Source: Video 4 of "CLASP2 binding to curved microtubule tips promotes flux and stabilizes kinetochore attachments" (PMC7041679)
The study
The authors deplete both endogenous CLASP proteins (CLASP1 and CLASP2) by RNAi in human U2OS cells and express RNAi-resistant, mRFP-tagged CLASP2γ, either wild type or mutated in particular domains, to test what each domain does in mitosis.

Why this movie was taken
It is one of a series following live cells with each construct. This cell expresses the IP12 mutant, altered in both SxIP motifs, which normally let CLASP2 bind EB proteins and track growing microtubule plus-ends. Left panel, merge: mRFP-CLASP2γ IP12 (red), H2B-GFP marking chromosomes (green) and microtubules stained with 20 nM SiR-tubulin (magenta). Right panel: H2B-GFP alone in white. The cells also carry photoactivatable GFP–α-tubulin. Spinning-disk confocal, 60× objective; 11 planes 1 µm apart, collected every 2 min. The printed clock is hours:minutes and runs from 00:00 to 01:10. No scale bar is given for the movie.

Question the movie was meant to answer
How do the chromosomes behave, and with what timing, as a cell with this mutant CLASP2 goes through mitosis?

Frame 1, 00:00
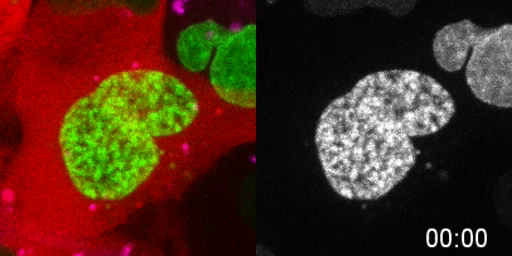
This human U2OS cell is preparing to divide. In mitosis it must condense its chromosomes, dismantle the nuclear envelope, build a bipolar spindle and attach each sister kinetochore to microtubules from opposite poles. The spindle checkpoint holds off anaphase until kinetochores are attached. CLASPs, known from other work, favour microtubule growth and rescue; at kinetochores they help attached plus-ends add tubulin, which sustains spindle length and poleward flux. Losing both CLASPs shortens spindles and disturbs chromosome alignment. Here the endogenous proteins are targeted by RNAi and replaced by CLASP2γ IP12, which should bind EB proteins poorly, so the movie asks whether mitosis can proceed without CLASP2 tracking growing plus-ends.

The cell is probably in early prophase. H2B-GFP shows chromatin gathered into coarse clumps and short threads throughout a large, indented nucleus, whereas the neighbouring nuclei are smoother, as in interphase. The nuclear envelope is probably still closed, because the chromatin keeps a sharp, smooth border and the mutant CLASP2 is stronger in the cytoplasm than in most of the nucleus. The mutant looks diffuse, as expected without EB binding, though single plus-ends would be hard to resolve here. SiR-tubulin marks only scattered spots, with no spindle yet. A few tiny H2B-positive bodies beside the nucleus could be micronuclei or chromatin fragments.

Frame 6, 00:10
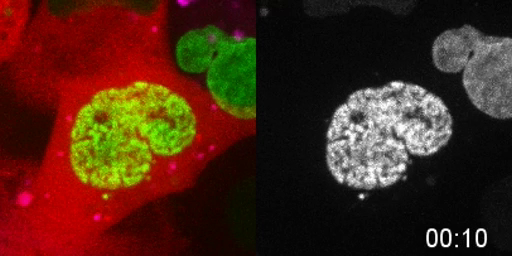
The cell moves further into prophase. Condensin and histone changes are presumably compacting the chromatin: H2B-GFP resolves from coarse clumps into finer, partly separated threads, many along the nuclear edge, with clearer chromatin-poor gaps between them. This is gradual over the ten minutes and most obvious from about 00:06.

The nucleus also becomes smaller in outline and its cleft deepens. Dynein pulling on the envelope through centrosomal microtubules is known to indent prophase nuclei and could contribute, but SiR-tubulin shows no clear asters or spindle here. Meanwhile the cell's margins draw in, leaving more empty space beside it, consistent with early mitotic rounding as adhesions loosen.

The envelope probably still confines the chromosomes, since they keep a continuous border. CLASP2 IP12 looks slightly stronger between the threads, perhaps from early leakage into the nucleus, or from cytoplasm above and below it as the cell thickens. Prophase condensation therefore proceeds with this mutant present.

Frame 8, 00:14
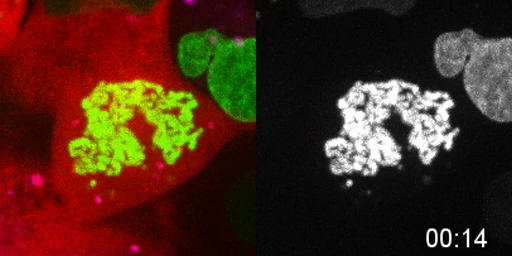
The cell completes prophase and enters prometaphase: the nuclear envelope almost certainly breaks down between 00:12 and 00:14. At 00:12 the chromosomes have thickened into distinct rods but still share a smooth boundary. Two minutes later that boundary is gone, chromosome arms jut from a ragged mass, and CLASP2 IP12, until now weaker in the nucleus, becomes as strong there as in the surrounding cytoplasm. H2B-GFP also brightens, consistent with further compaction packing histone more tightly. Cdk1 is known to drive this switch by phosphorylating lamins and nuclear pore proteins.

The chromosomes now form an arch around the former cleft. SiR-tubulin shows two very faint patches in this space, one deep in the cleft and one at its mouth, probably the first microtubules around two centrosomes. Such microtubules and dynein may have helped open the cleft by pulling on the envelope, but that force is not shown. The cell's edge bulges more convexly as rounding continues. Mitotic entry thus proceeds with the mutant; chromosome capture and alignment remain untested.

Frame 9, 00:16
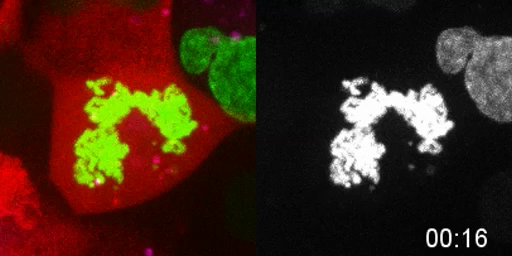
The cell is now in early prometaphase, and its freed chromosomes are being rearranged, most likely by microtubules of a forming spindle. Within two minutes the loose mass contracts into a narrower, denser arch, the chromosome-free space inside it widens, and the two limbs move apart. Such speed fits motor-driven transport better than passive drift. In other human cells, early prometaphase chromosomes form a rosette or ring around the nascent spindle: dynein rapidly carries kinetochores along microtubules while polar ejection forces push arms outward (PMC5832872). This arch may be an incomplete version of that ring.

SiR-tubulin supports this: two faint but distinct patches lie in the chromosome-free space, the stronger deep under the arch and the weaker at its mouth, about a quarter of the cell's width apart. They are probably the two asters of a young bipolar spindle, although attachments cannot be seen. A small chromosome cluster protrudes from one shoulder and another from the end of the opposite limb; these are probably not yet drawn in, which is normal this early. CLASP2 IP12 remains diffuse, with no obvious kinetochore foci. Chromosome movement therefore begins promptly with the mutant, but no metaphase plate exists yet.

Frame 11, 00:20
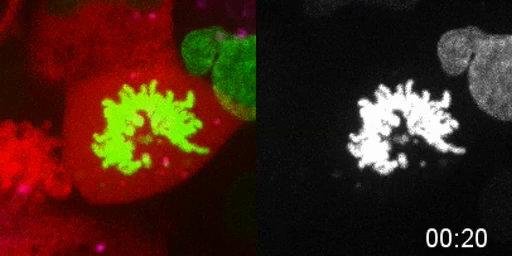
The cell's chromosomes are gathering into a prometaphase rosette, most likely because kinetochores are being held near the spindle while their arms are pushed outward. The protruding shoulder cluster is drawn into the main mass by 00:18, and individual arms then stand out radially around the outer edge, as expected if chromokinesins and growing microtubules push on them. By 00:20 the whole group is more compact and the two limbs curve toward each other, so the earlier widening of the central space has reversed.

The open horseshoe supports the incomplete-ring idea. SiR-tubulin still forms two patches at 00:18, both stronger than before, so a bipolar array is more likely than a single-pole one. By 00:20 the signal lies along the inner margin of the horseshoe and the patches no longer separate, perhaps because the spindle is tipping out of the image plane. One arm trails from a limb, and a small chromosome or fragment lies off the other limb's end. Faint H2B-positive material within the arch may be out-of-focus chromatin or a fragment. The cell keeps rounding, and CLASP2 IP12 remains diffuse. Chromosomes thus congregate with this mutant, but no metaphase plate has formed.

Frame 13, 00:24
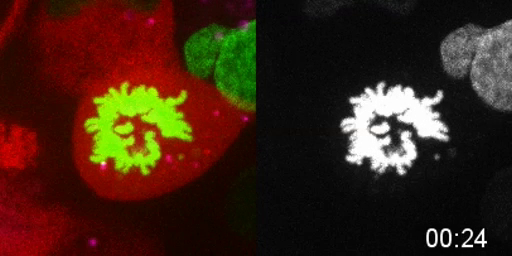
The cell's chromosomes are closing the horseshoe into a nearly complete prometaphase ring. The shorter limb extends and curls round by 00:22, then turns inward toward the opposite limb by 00:24, leaving only a narrow gap. The arm trailing from that opposite limb is largely drawn in, while others still radiate outward. Kinetochores are probably being gathered around a spindle seen roughly end-on, with polar ejection forces holding the arms out. Weak SiR-tubulin signal is strongest inside the ring, where that spindle should be, but its two poles are not separable in this view.

At 00:24 a chromosome or chromosome segment lies separate inside the ring. It may be moving inward as the ring fills in to form a plate, or it may sit nearer a pole above or below the others. The tiny H2B-positive body outside stays apart, which favours a micronucleus or acentric fragment over a late-arriving chromosome. With diffuse CLASP2 IP12, congression continues about ten minutes after envelope breakdown, though alignment is incomplete.

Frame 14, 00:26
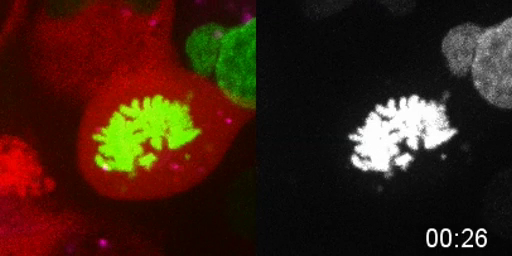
The cell's chromosomes abruptly give up the ring and pack into a broad, oblique band, probably the start of a metaphase plate. Within two minutes the curled limb is no longer distinct and the central space shrinks to a few small gaps. Two processes could combine: kinetochores gaining attachments to both poles and pulling chromosomes into the ring's centre, and the spindle turning from end-on toward side-on. Tilting is supported by the ring narrowing mainly across one axis and by the long radiating arm fading to a faint, probably defocused remnant.

A band fits the bipolar spindle suggested by the earlier pair of SiR-tubulin patches. That signal now lies within the band and on its concave side, without resolving the poles. The band remains thick and ragged, and one chromosome or small group lies apart on its concave side, perhaps still congressing. The tiny H2B-positive body again stays outside. With diffuse CLASP2 IP12, chromosomes are therefore gathering about 12 minutes after envelope breakdown, but alignment is unfinished.

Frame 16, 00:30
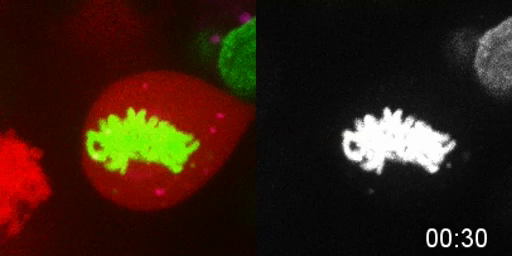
The cell keeps compacting its chromosomes toward a plate, but the plate is not yet flat. By 00:28 the chromosome that lay apart on the concave side is no longer separate and has probably congressed into the mass. By 00:30 the cleft dividing the band has largely closed. The whole band also turns, from one oblique tilt through level to a slight opposite tilt, as expected if the spindle rotates while motors pull its astral microtubules. The neighbouring nuclei dim at 00:28, so a focus shift may exaggerate the first change.

SiR-tubulin now forms a faint cap on each long face of the band, the first side view of a bipolar spindle with chromosomes between its half-spindles. The band still bows into an arc, with arms jutting mostly from its convex side and one looping out at an end, and by 00:30 the cap on the concave side is the stronger. Uneven pushing from the two sides or an oblique view could produce this curve, so it need not mean a single pole. Sixteen minutes after envelope breakdown, with diffuse CLASP2 IP12, alignment is advancing but incomplete.

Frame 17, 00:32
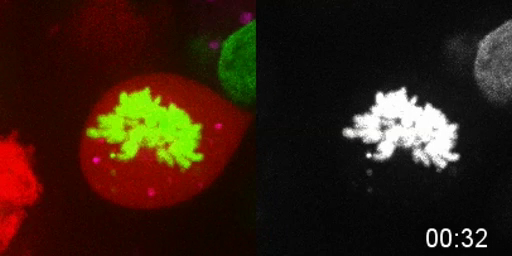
The cell's chromosomes spread out again instead of flattening into a plate. The band becomes deeper across its short axis, gaps reopen within it, and the loop at one end gives way to an outstretched arm. Its concave side deepens between groups of chromosomes that now project toward it. Probably the spindle is rocking back toward an oblique view, which would make a thick, curved plate look broader. Alternatively, kinetochore attachments are still unstable and chromosomes are oscillating or slipping out of alignment. Both could contribute, so the compactness at 00:30 partly reflected viewing angle, and my 00:26 call of a starting plate was premature.

The spindle has not been lost: SiR-tubulin still marks a cap on the concave side, while the cap on the other face is now weak, as expected if that half-spindle has tipped behind the chromosomes. A small H2B-positive body now lies beside a projecting arm, with fainter ones beyond; these are probably fragments or micronuclei rather than whole chromosomes. Eighteen minutes after envelope breakdown, this mutant cell remains in prometaphase, with no sister separation visible.

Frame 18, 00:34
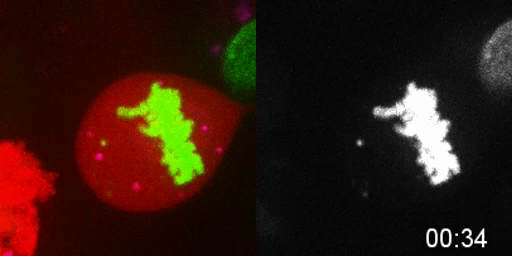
The cell's chromosomes now line up as a recognisable, though ragged, metaphase plate, most likely because the spindle has swung round so that the plate is seen nearly edge-on. Within two minutes the broad, curved mass becomes a narrow, nearly straight band with most internal gaps gone, and its long axis turns by nearly 50 degrees. So fast a change fits rotation of an already largely aligned set better than every chromosome congressing at once, although some may also have moved in. SiR-tubulin now shows a half-spindle as a faint dome on each face of the plate, so the spindle is bipolar.

Alignment is incomplete: one chromosome or long arm projects from the plate's side into the larger half of the cytoplasm, with a shorter one beside it. The small H2B-positive body stays behind, well away from the plate, so it probably lacks a working kinetochore attachment. Twenty minutes after envelope breakdown, the mutant-expressing cell has nearly aligned its chromosomes, and sisters remain together.

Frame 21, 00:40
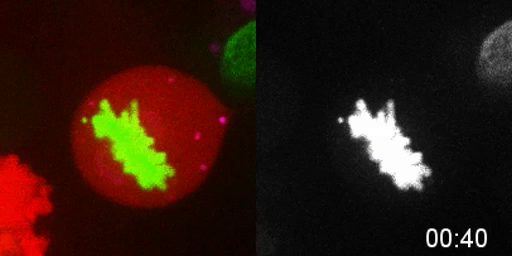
The cell completes chromosome alignment to a recognisable metaphase plate, then keeps turning and moving its spindle. By 00:36 the long projecting chromosome or arm has shortened and folded against the plate, and by 00:38 no chromosome stands clearly apart, about 24 minutes after envelope breakdown. This fits late congression, although tilt may have hidden part of the projection.

The plate then shifts across the rounded cell and its long axis swings by about 17 degrees by 00:40, probably because cortical dynein pulls on astral microtubules. SiR-tubulin keeps a half-spindle on each face of the plate and both move with it, so the whole bipolar spindle is repositioned rather than the chromosomes alone. Arms now jut from the opposite face near one end, perhaps swept out by the turn or pushed outward, so the plate is not perfectly tidy. The small H2B-positive body ends up beside the plate's edge, largely because the plate approaches it; incorporation is not shown. Alignment therefore succeeds with diffuse CLASP2 IP12, and sisters remain together.

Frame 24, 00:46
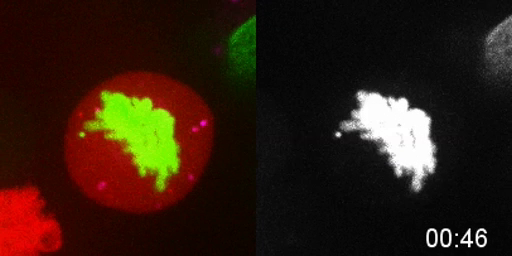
The cell holds its sister chromatids together while the spindle probably rolls again, turning the plate from nearly edge-on to oblique. The narrow plate broadens at 00:42 and stays broad, and at 00:44 a small chromosome-poor gap opens near its centre with arms radiating around the rim. This fits a tilted plate with spindle microtubules passing through its middle, and is easier to explain than many chromosomes losing alignment at once. SiR-tubulin still caps both sides of the mass throughout, less prominently by 00:44, as expected of a bipolar spindle tipping out of the image plane.

By 00:46 the gap has mostly closed and the mass bows, with faint, probably defocused arms trailing from one end. Bowing could come from uneven spindle forces or some loss of alignment as well as tilt, so "completes alignment" at 00:40 was too firm. The small H2B-positive body stays separate, favouring a fragment or micronucleus. The cell's last pointed corner rounds off, probably as an adhesion or retraction fibre yields. Thirty-two minutes after envelope breakdown, the mutant-expressing cell has not entered anaphase; whether its checkpoint remains active is not shown.

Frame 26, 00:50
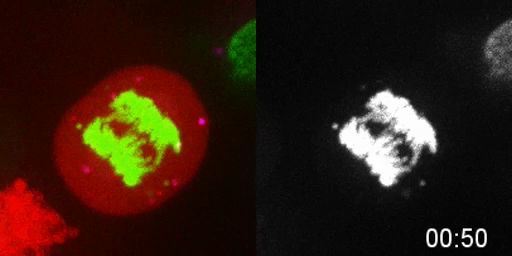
The cell enters anaphase between 00:48 and 00:50, about 36 minutes after envelope breakdown. At 00:48 its chromosomes form the tidiest, most compact plate so far, about as narrow as at 00:38 but with smoother edges and none clearly astray. SiR-tubulin caps lie on both faces, farther apart than at 00:46, so spindle and plate are again side-on and the earlier bowing was probably mostly tilt. Two minutes later two roughly parallel chromatid sets lie either side of the former plate, each with a SiR-tubulin cap on its outer face. Near-simultaneous separation fits checkpoint release: APC/C would drive securin and cyclin B destruction, freeing separase to cut cohesin. The outer spindle ends also move about a fifth farther apart, so spindle elongation (anaphase B) has probably begun.

H2B-positive strands still span the gap. Most are probably long arms trailing their kinetochores this early, but a lagging chromatid or bridge, especially along one edge, cannot be excluded. The cell begins to lengthen along the separation axis. The small H2B-positive body stays outside the sets, and a fainter one lies near the other end of the gap, probably fragments. Diffuse CLASP2 IP12 thus accompanies alignment and anaphase onset; segregation fidelity remains open.

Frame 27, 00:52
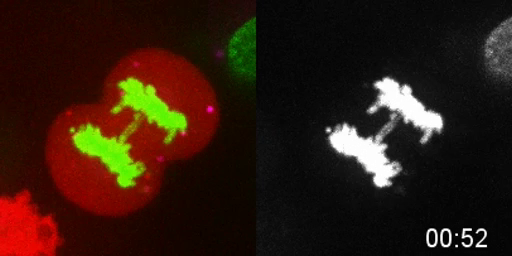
The cell is now well into anaphase and has begun cytokinesis. Within two minutes the distance between the two chromatid sets grows by about half, to compact, parallel bars, with most of the material between them drawn in. SiR-tubulin caps still mark the poleward faces, but their outer ends move apart only slightly, so most of this step is chromatids closing on the poles as kinetochore fibres shorten (anaphase A), not further spindle elongation (anaphase B). The cell lengthens along the same axis and a furrow cuts in from both sides midway between the sets. In other human cells, midzone centralspindlin activates Ect2 and RhoA there, and actomyosin constricts the cortex.

Most strands at 00:50 were therefore trailing arms, as suspected. Two arms still hang from one set, and one arm-thick strand nearly or fully spans the gap. Its fainter junction with one set suggests long sister arms overlapping or barely separated, but a bridge or lagging chromatid remains possible. The small H2B-positive body now lies against one set's end. CLASP2 IP12 shows no obvious midzone enrichment, yet separation and furrowing proceed promptly.

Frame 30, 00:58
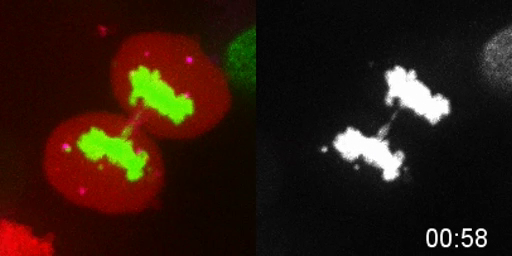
The cell carries the furrow almost to completion and is probably passing from late anaphase into telophase. The chromatid sets gain most of their extra separation by 00:54, then hold a nearly constant distance while actomyosin presumably keeps constricting the cortex, leaving two rounded daughters joined at a narrow neck by 00:58. The sets shorten and thicken as the remaining hanging arms are largely drawn in. Microtubules reorganise too: SiR-tubulin fades at the poleward faces and from 00:56 forms a distinct bundle through the neck, the central spindle being compacted by the furrow.

The strand across the gap does not retract. It runs along this bundle, thinning into a fine thread toward one daughter while staying thicker near the other, as expected of chromatin under tension. My 00:52 preference for overlapping arms is therefore weaker: a chromatin bridge is now likelier, from unresolved catenation, fused arms or incomplete cohesin loss, though a stretched lagging chromatid is possible.

At least two small H2B-positive bodies lie apart in one daughter and could become micronuclei. Cytokinesis thus proceeds with this mutant; one cell cannot link the bridge to it.

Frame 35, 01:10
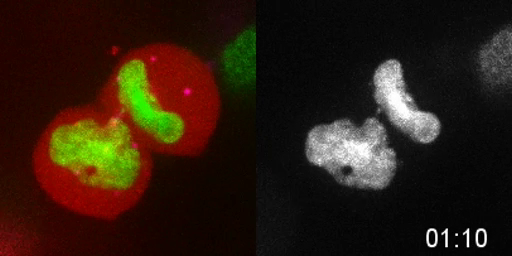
The two daughters exit mitosis and rebuild nuclei. From 01:00 the chromosome arms lose their jagged outlines. By 01:02 the ends of each set round up and pale while the middle stays dense, and by 01:10 H2B-GFP is dimmer and smoother throughout, about 20 minutes after anaphase onset. This fits falling Cdk1 activity, phosphatases, envelope resealing and import-driven swelling. In other human cells, envelope proteins gather first on the peripheral, pore-rich 'noncore' chromatin, and the central core becomes pore-free (PMC11926407), which could explain this order.

One nucleus becomes broad and lobed with a chromatin-free hole, the other a curved rod. Tilt probably exaggerates the contrast, especially after 01:06. Between 01:06 and 01:10 the nuclei also draw closer across the neck.

The bridge persists to 01:06; by 01:10 only specks and a lobe pointing at the neck remain, so it may have retracted, broken or left focus. The SiR-tubulin bundle through the neck shortens and brightens into a compact focus, as a midbody forms, and CLASP2 IP12 also collects there, reaching about 1.5 times its cytoplasmic level by 01:04. Abscission is not shown. The brightest fragment is no longer separate after 01:04, perhaps hidden or incorporated. The mutant-expressing cell therefore divides and re-forms nuclei, with imperfect segregation likely.

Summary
This U2OS cell divided with CLASP2γ IP12, which should bind EB proteins poorly, in place of its own CLASPs. Chromatin condensed from 00:00 to 00:12, and the envelope almost certainly broke down between 00:12 and 00:14. Freed chromosomes formed an arch around two faint SiR-tubulin patches, probably the young spindle's asters, then a nearly closed ring by 00:24. They gathered into a thick, changing band from 00:26, a ragged plate at 00:34, and a tidier one by 00:38. SiR-tubulin capped both faces of the chromosomes from 00:28, so the spindle was bipolar. It turned repeatedly, and the plate was tidiest at 00:48. Sisters separated between 00:48 and 00:50, presumably after checkpoint release and cohesin cleavage. Spindle elongation came mostly in that first step, chromatid-to-pole movement in the next. Furrowing began by 00:52; a microtubule bundle crossed the narrowing neck from 00:56 and became compact by 01:10. Chromatin decondensed and nuclei re-formed by 01:10. A chromatin strand spanned the gap until 01:06. CLASP2 IP12 looked diffuse until it collected at the neck around 01:04.

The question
The movie largely answers it for this cell. Chromosomes congress, align and separate into two sets: a recognisable plate appears 20–24 minutes after envelope breakdown (00:34–00:38), and anaphase follows breakdown by 34–38 minutes (00:48–00:50). The study's single example cells put this in context: anaphase came roughly 16–20 minutes after breakdown in the untreated cell, 26–30 with wild-type CLASP2γ, and over an hour with both CLASPs depleted. The mutant cell is thus much closer to rescue than to depletion, with at most a modest delay. Plus-end tracking by CLASP2 seems dispensable for alignment and anaphase, provided depletion and the mutation worked. Frames 00:52–01:06 suggest imperfect segregation through a probable bridge, absent from the wild-type example. One cell per condition cannot establish a difference in timing or fidelity. Flux and attachment cannot be judged, and tilt blurs the moment alignment finishes.

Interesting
1. A strand links the separating sets from 00:52 and thins under apparent tension, probably as a chromatin bridge. Catenated or fused sister DNA, or a merotelic chromatid, could cause it. I am fairly confident of the strand, not its cause, and one cell cannot give its frequency. The wild-type example has a clear gap at the same stage. Staining for PICH and centromeres, and counting bridges with wild-type CLASP2, would test this.

2. Tiny H2B-positive bodies lie beside the nucleus at 00:00 and separate bodies persist through division, though their number and brightness vary and their identity from frame to frame is uncertain. They may be micronuclei or acentric fragments from an earlier error, or GFP-positive vesicles; confidence is low to moderate. Centromere, lamin and γH2AX staining, with tracking across two divisions, could tell.

3. The plate repeatedly changes tilt between 00:26 and 00:48, carrying its half-spindles with it. Weak EB binding might disturb astral microtubules and spindle orientation, but plates also turn in the wild-type and depleted examples, so ordinary rotation is likelier; confidence in a mutant effect is low. Tracking labelled centrosomes in 3D, in mutant and wild-type cells, with dynein inhibition, would test it.

